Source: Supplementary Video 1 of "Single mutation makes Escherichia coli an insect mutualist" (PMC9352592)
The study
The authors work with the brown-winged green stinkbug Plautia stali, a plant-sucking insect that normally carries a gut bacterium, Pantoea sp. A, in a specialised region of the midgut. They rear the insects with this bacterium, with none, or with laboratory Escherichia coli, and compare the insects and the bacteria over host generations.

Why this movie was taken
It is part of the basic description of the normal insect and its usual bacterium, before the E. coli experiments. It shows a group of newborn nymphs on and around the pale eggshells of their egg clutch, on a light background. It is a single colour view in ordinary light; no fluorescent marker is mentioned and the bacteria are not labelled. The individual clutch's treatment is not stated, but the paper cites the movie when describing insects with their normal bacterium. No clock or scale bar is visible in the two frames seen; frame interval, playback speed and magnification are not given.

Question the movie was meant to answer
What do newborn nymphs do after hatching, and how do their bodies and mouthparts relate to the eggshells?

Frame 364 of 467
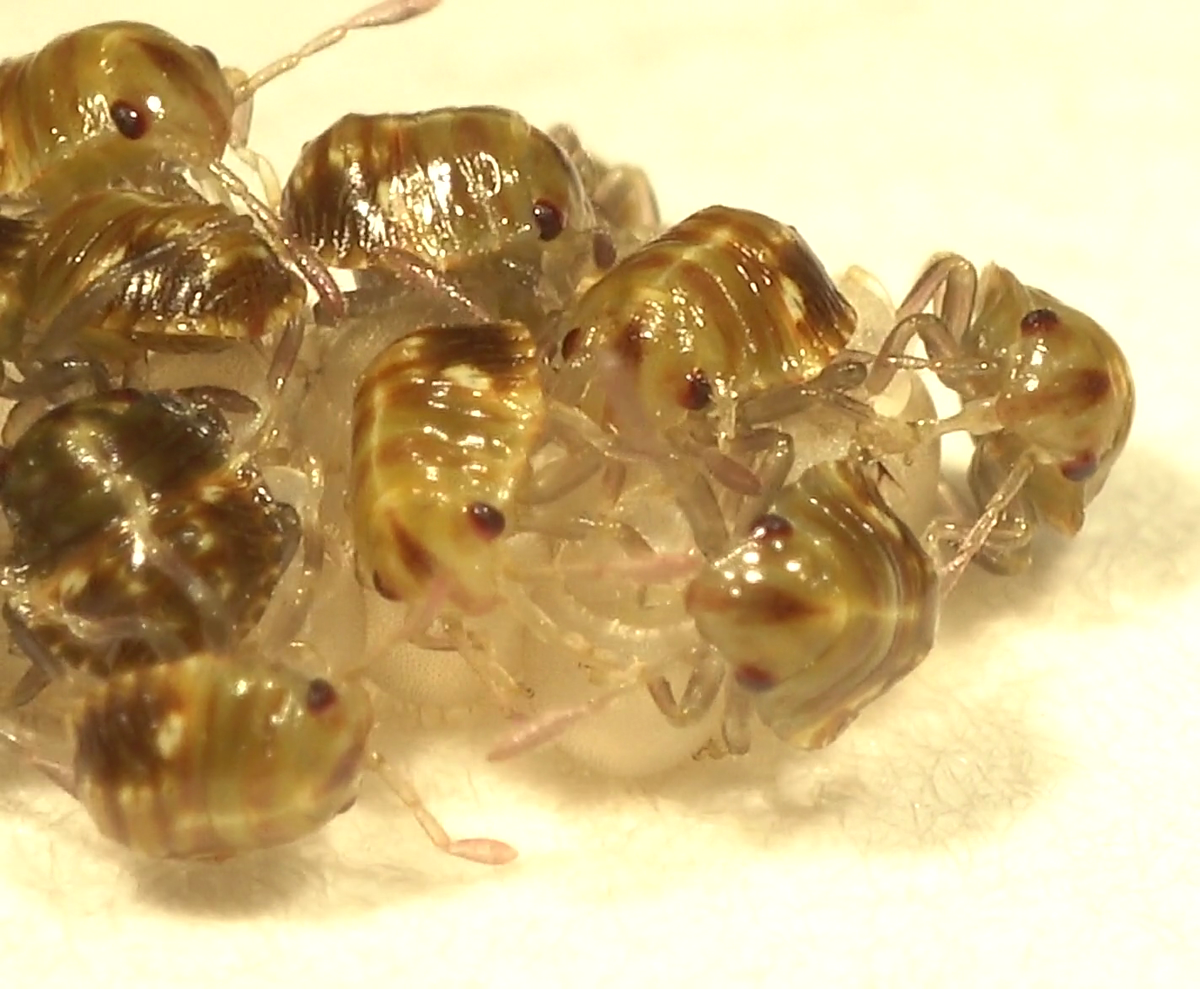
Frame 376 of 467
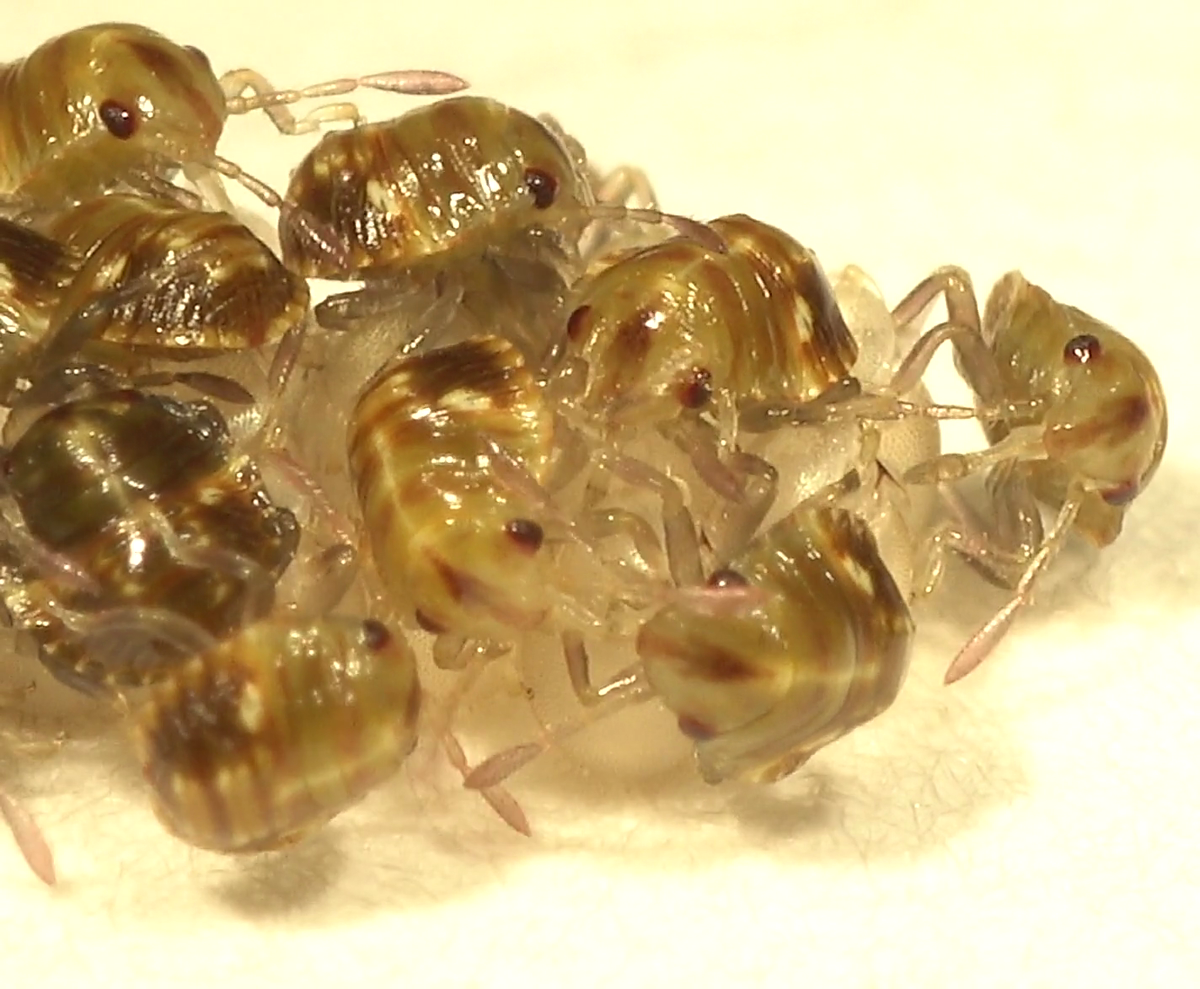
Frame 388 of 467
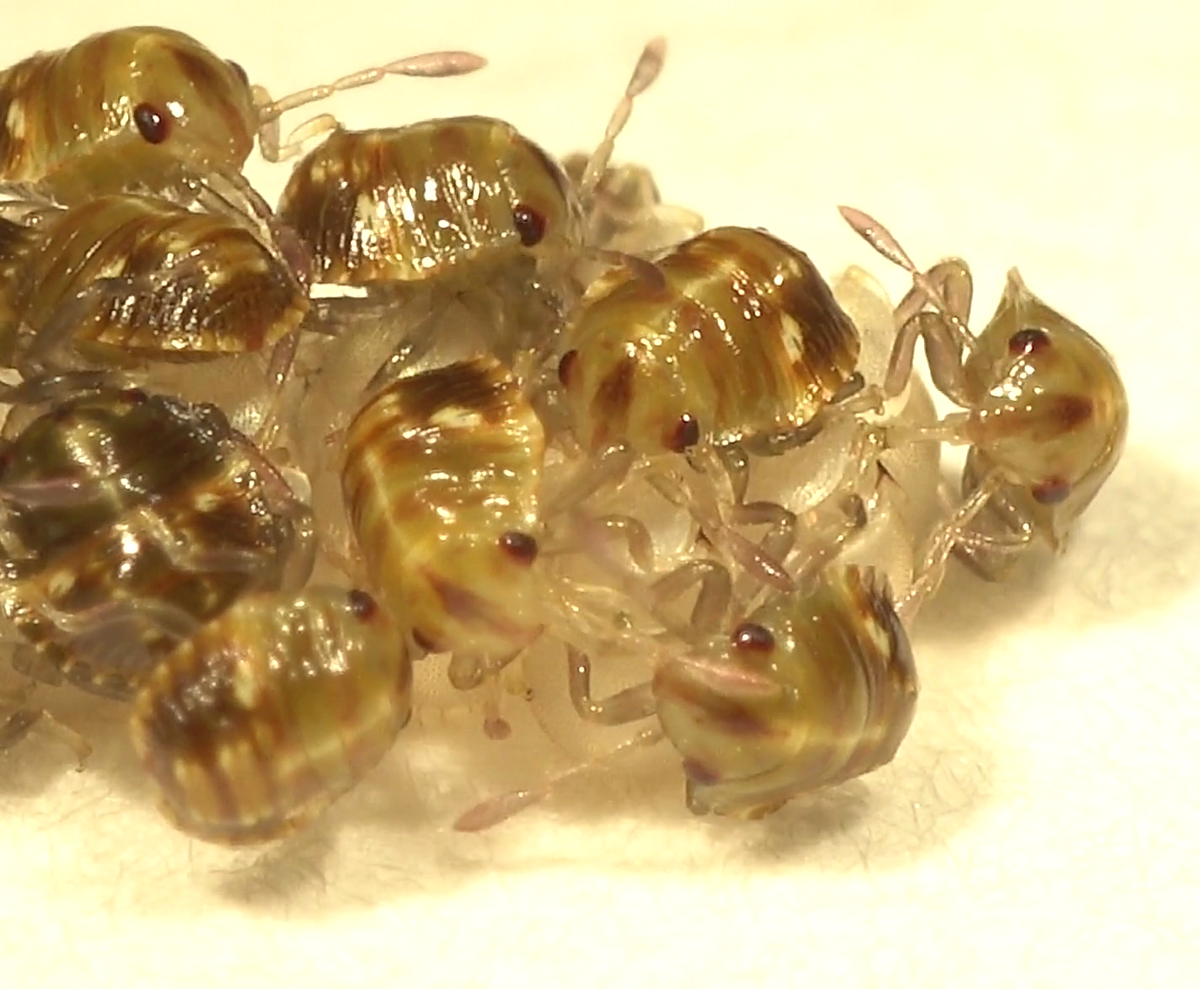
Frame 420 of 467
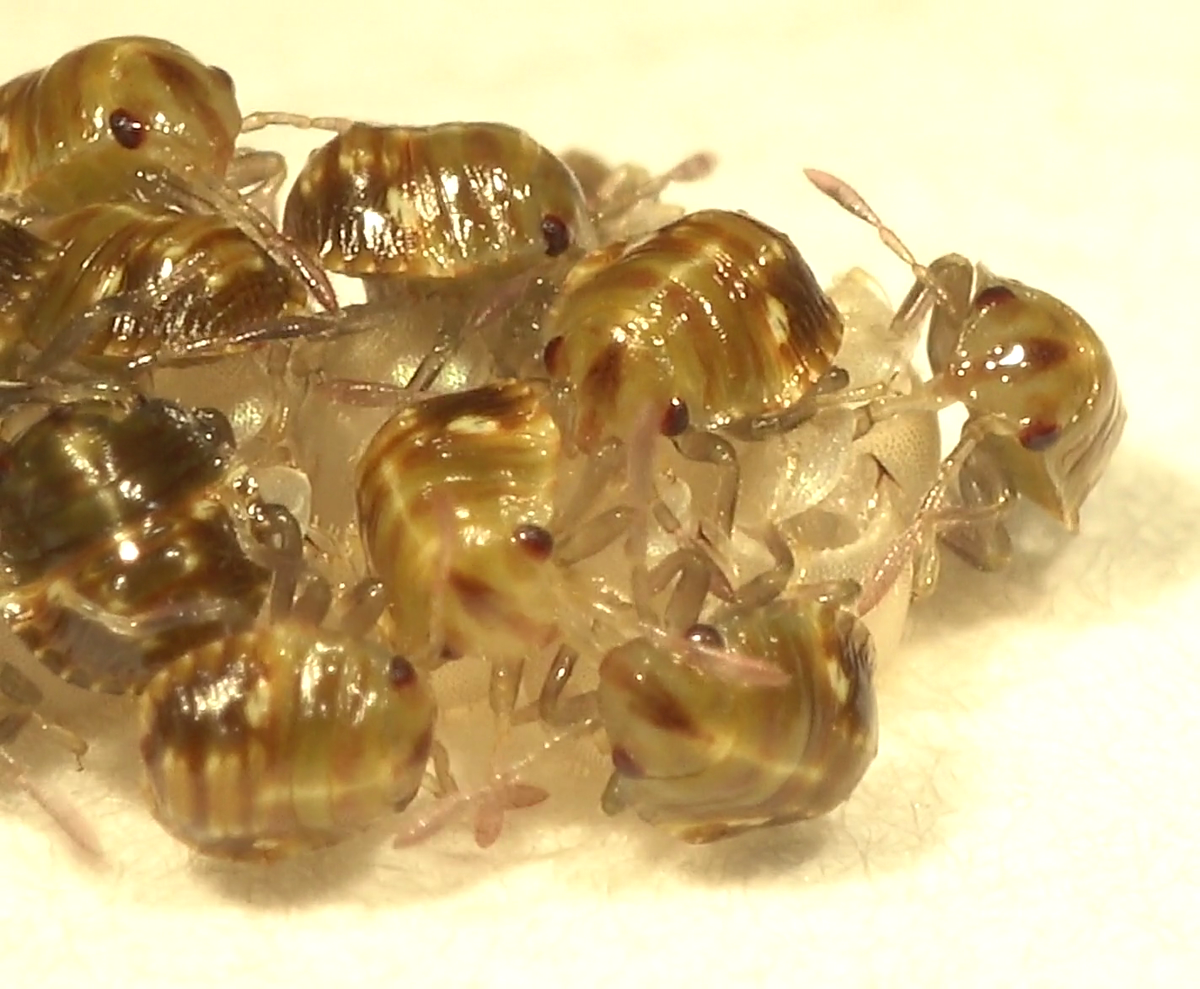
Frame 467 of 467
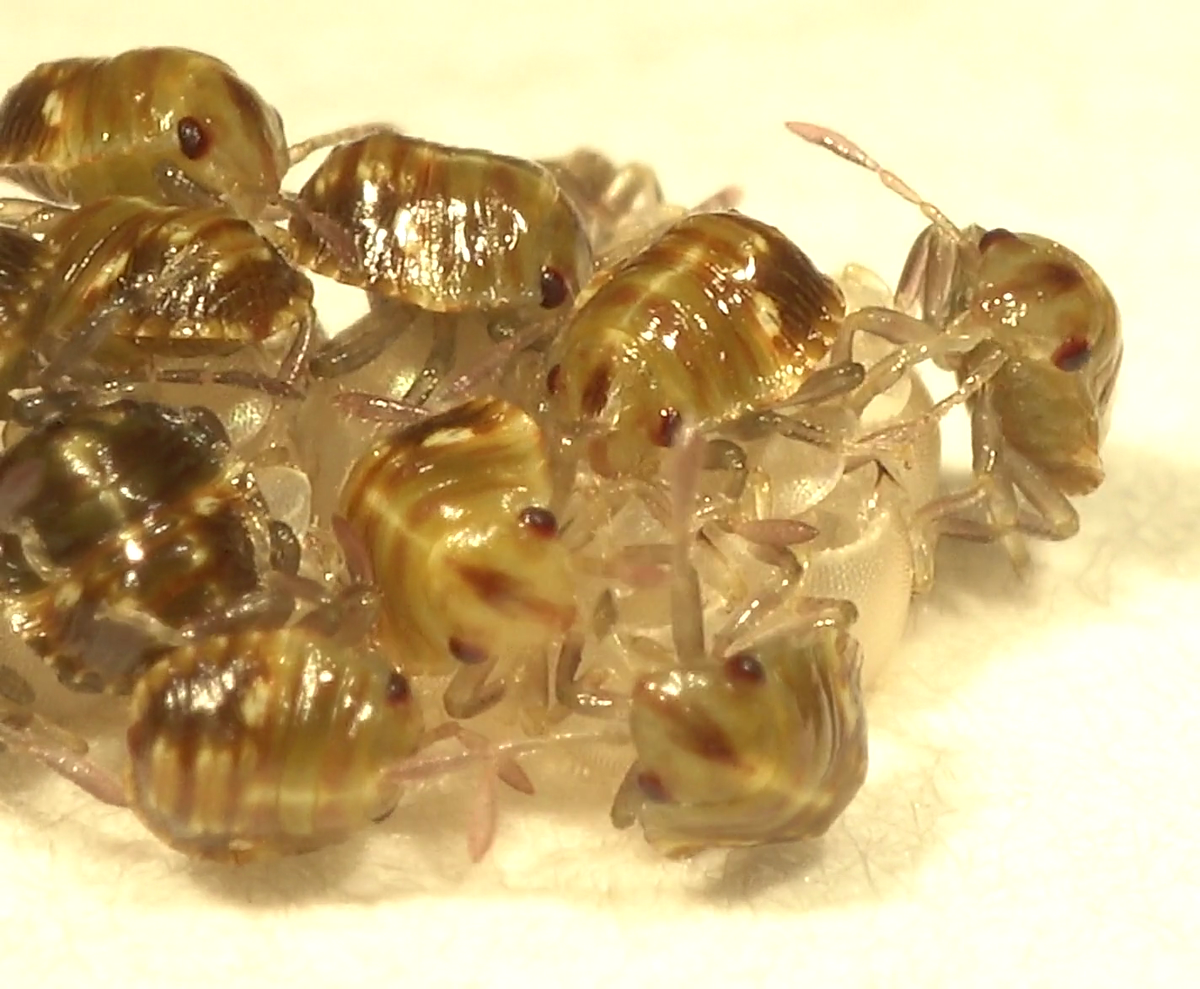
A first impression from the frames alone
One nymph switches from a long labial hold to repeated short placements. Seen: through much of frames 1-364 this nymph's labium points into the clutch and stays directed inward while the head rocks and the antennae swing. At about 371-376 the whole labium comes out with the head, with its dark tapered end exposed. It is then placed at a gap, across a shell wall, at an edge by the sibling's leg, and on a translucent shell edge at about 440. No stylet is seen trailing from the tip. Inference: this could be a within-animal change from sustained uptake at one spot to sampling of new spots, for example because local secretion ran out or the animal was disturbed. The earlier hold may only look stable because the tip was hidden.

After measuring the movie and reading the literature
Bug nymph's long beak hold is several placements
One newborn stinkbug pulls its beak fully out of the egg clutch late in the movie, but it had already moved its beak several times before and afterwards held it in one place for about 45 frames, so a change from one long hold to many short ones is not shown.

Newly hatched Plautia stali acquire their gut bacterium by probing the maternal smear on the eggshells. The first reader proposed that one nymph, at the right edge, changed from one long beak hold to many short placements. The decisive test, tip-contact time before and after, cannot be run: a sibling hides the tip for most of frames 141-235.

What is seen, in 1 nymph of 1 clutch: from frame 366 the blunt dark last segment slides into view, and by 370-376 the whole labium is exposed across a shell wall. A second exposure follows at about 434-441. No stylet is visible, though one might be too fine to resolve. No splice, repeated frame or stage drift explains this.

The contrast built on it is not supported. Before 364 the shaft or its joint changes position at least six times, at about 103-110, 122-150, 235-240, 245-258, 307-320 and 328-329. After the withdrawal, one placement of about 45 frames (388-432) follows, similar to three earlier bouts of about 30-50 frames.

Several results go against this reading. Both full exposures of the tip come after 364. The hidden 141-235 stretch could be one long hold. And the near eye, tracked through all 467 frames, makes large steps (over 8 px) in 12.1% of frames before 364 and 27.5% after 376, above any earlier window of equal length, although the cut was chosen after looking. The excess lies in 376-388 and 433-467; during 388-432 it is 13.6%. I first thought the whole clutch had become restless, since image motion to the left and middle rises 1.26-1.34 times. Tracking siblings' eyes did not bear this out: 1 of 3 rises (7.8 to 18.8%), 1 is flat (6.3%), and 1 falls (16.3 to 9.6%). So more head movement late is probably real for this animal, but its cause is unknown.

The best reading is ordinary intermittent probing, with one placement ending in full view. A sibling also moves its tip over a shell, at frames 48-66. Running out of secretion, satiation and uptake are untested.

The source paper reports eggshell probing for about 30 minutes and shows one still (Fig. 1g). The nearest earlier paper opened says the same for this species; in Halyomorpha, nymphs without symbiont stay longer on the egg mass. No bout lengths were found in the passages read, but the behaviour is known. By their captions the other movies show only bacteria. Side-view filming of many nymphs with a visible tip and stained smear would settle it.

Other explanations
1. Visibility bias: the early hold looks stable because the sibling hides the apical segments (about 70% as a contributor to the impression; it can coexist with the best explanation). FOR: at about 141-235 the shaft passes behind the sibling. AGAINST: it does not create the real withdrawal.

2. Disturbance by moving neighbours or a rise in restlessness (about 25% as a contributor). FOR: image motion in the left clutch is 11.84 in 364-376 against 7.19 before, and stays 1.26-1.34 times higher in the left and middle clutch after 376; the adjacent lower-right nymph has its highest rate in 364-376 (50%, but only 8 usable frame steps, and an antenna crosses the tracked eye then, so weak). AGAINST: only 1 of 3 tracked siblings has more large head steps after 376, so a clutch-wide rise is not supported; in the focal nymph's own image region motion rises just 1.07 times; coincidence is not cause.

3. True within-animal switch from sustained uptake to sampling, for example secretion running out or satiation (about 10%). FOR: more large head steps after 376, not consistently shared by siblings, and full tip exposures only late. AGAINST: moves before 364 and the 388-432 placement; uptake and secretion not measured; 1 animal, cut chosen after looking.

4. Splice, repeated frames or drift (below 3%). AGAINST: checks.

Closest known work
Nearest: PMC6544922 (passages opened), same species: newborn nymphs actively suck the smeared excrement for around 30 min right after hatching. Same behaviour; differs in giving no bouts for one animal.
PMC9352592 (source; passages and Fig. 1 opened): about 30 min of egg-surface probing; no bout structure.
PMC3943947 (passages opened): Halyomorpha halys nymphs probe the chorion; those from surface-sterilized eggs stayed longer on the mass, and the authors think inoculated nymphs move off. Nearest to the satiation idea, but scored daily by position.
PMC7728854 (review, passages opened): nymphs aggregate on the egg mass and ingest symbionts; cites Hosokawa et al. 2008, 'Symbiont acquisition alters behaviour of stinkbug nymphs' (PMC2412937, could not be opened; a lead only).
PMC3669201 (passages opened): egg smearing in Adomerus. PMC11389372: maternal smearing in P. stali. Neither gives labial bouts in the passages read.
Left as new: only a description of placements in 1 nymph, with no measured contact times.

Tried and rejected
A clutch-wide rise in restlessness, which I first favoured as a strong contributor from whole-region image motion, was weakened by tracking siblings: 1 of 3 rises. Far-eye tracking of the focal nymph was rejected early in the movie because it locked onto a head stripe. The top sibling's track left its eye and was rejected. Joint template matching was usable only at parts of 392-432 and about 258-304; elsewhere it jumped to other objects, so the other bouts rest on visual reading by one observer. One background patch gave false shifts where an antenna crossed it; the other was used. Tip-contact times before 364 could not be measured. Six literature searches gave no paper on labial bout lengths in hatchlings.

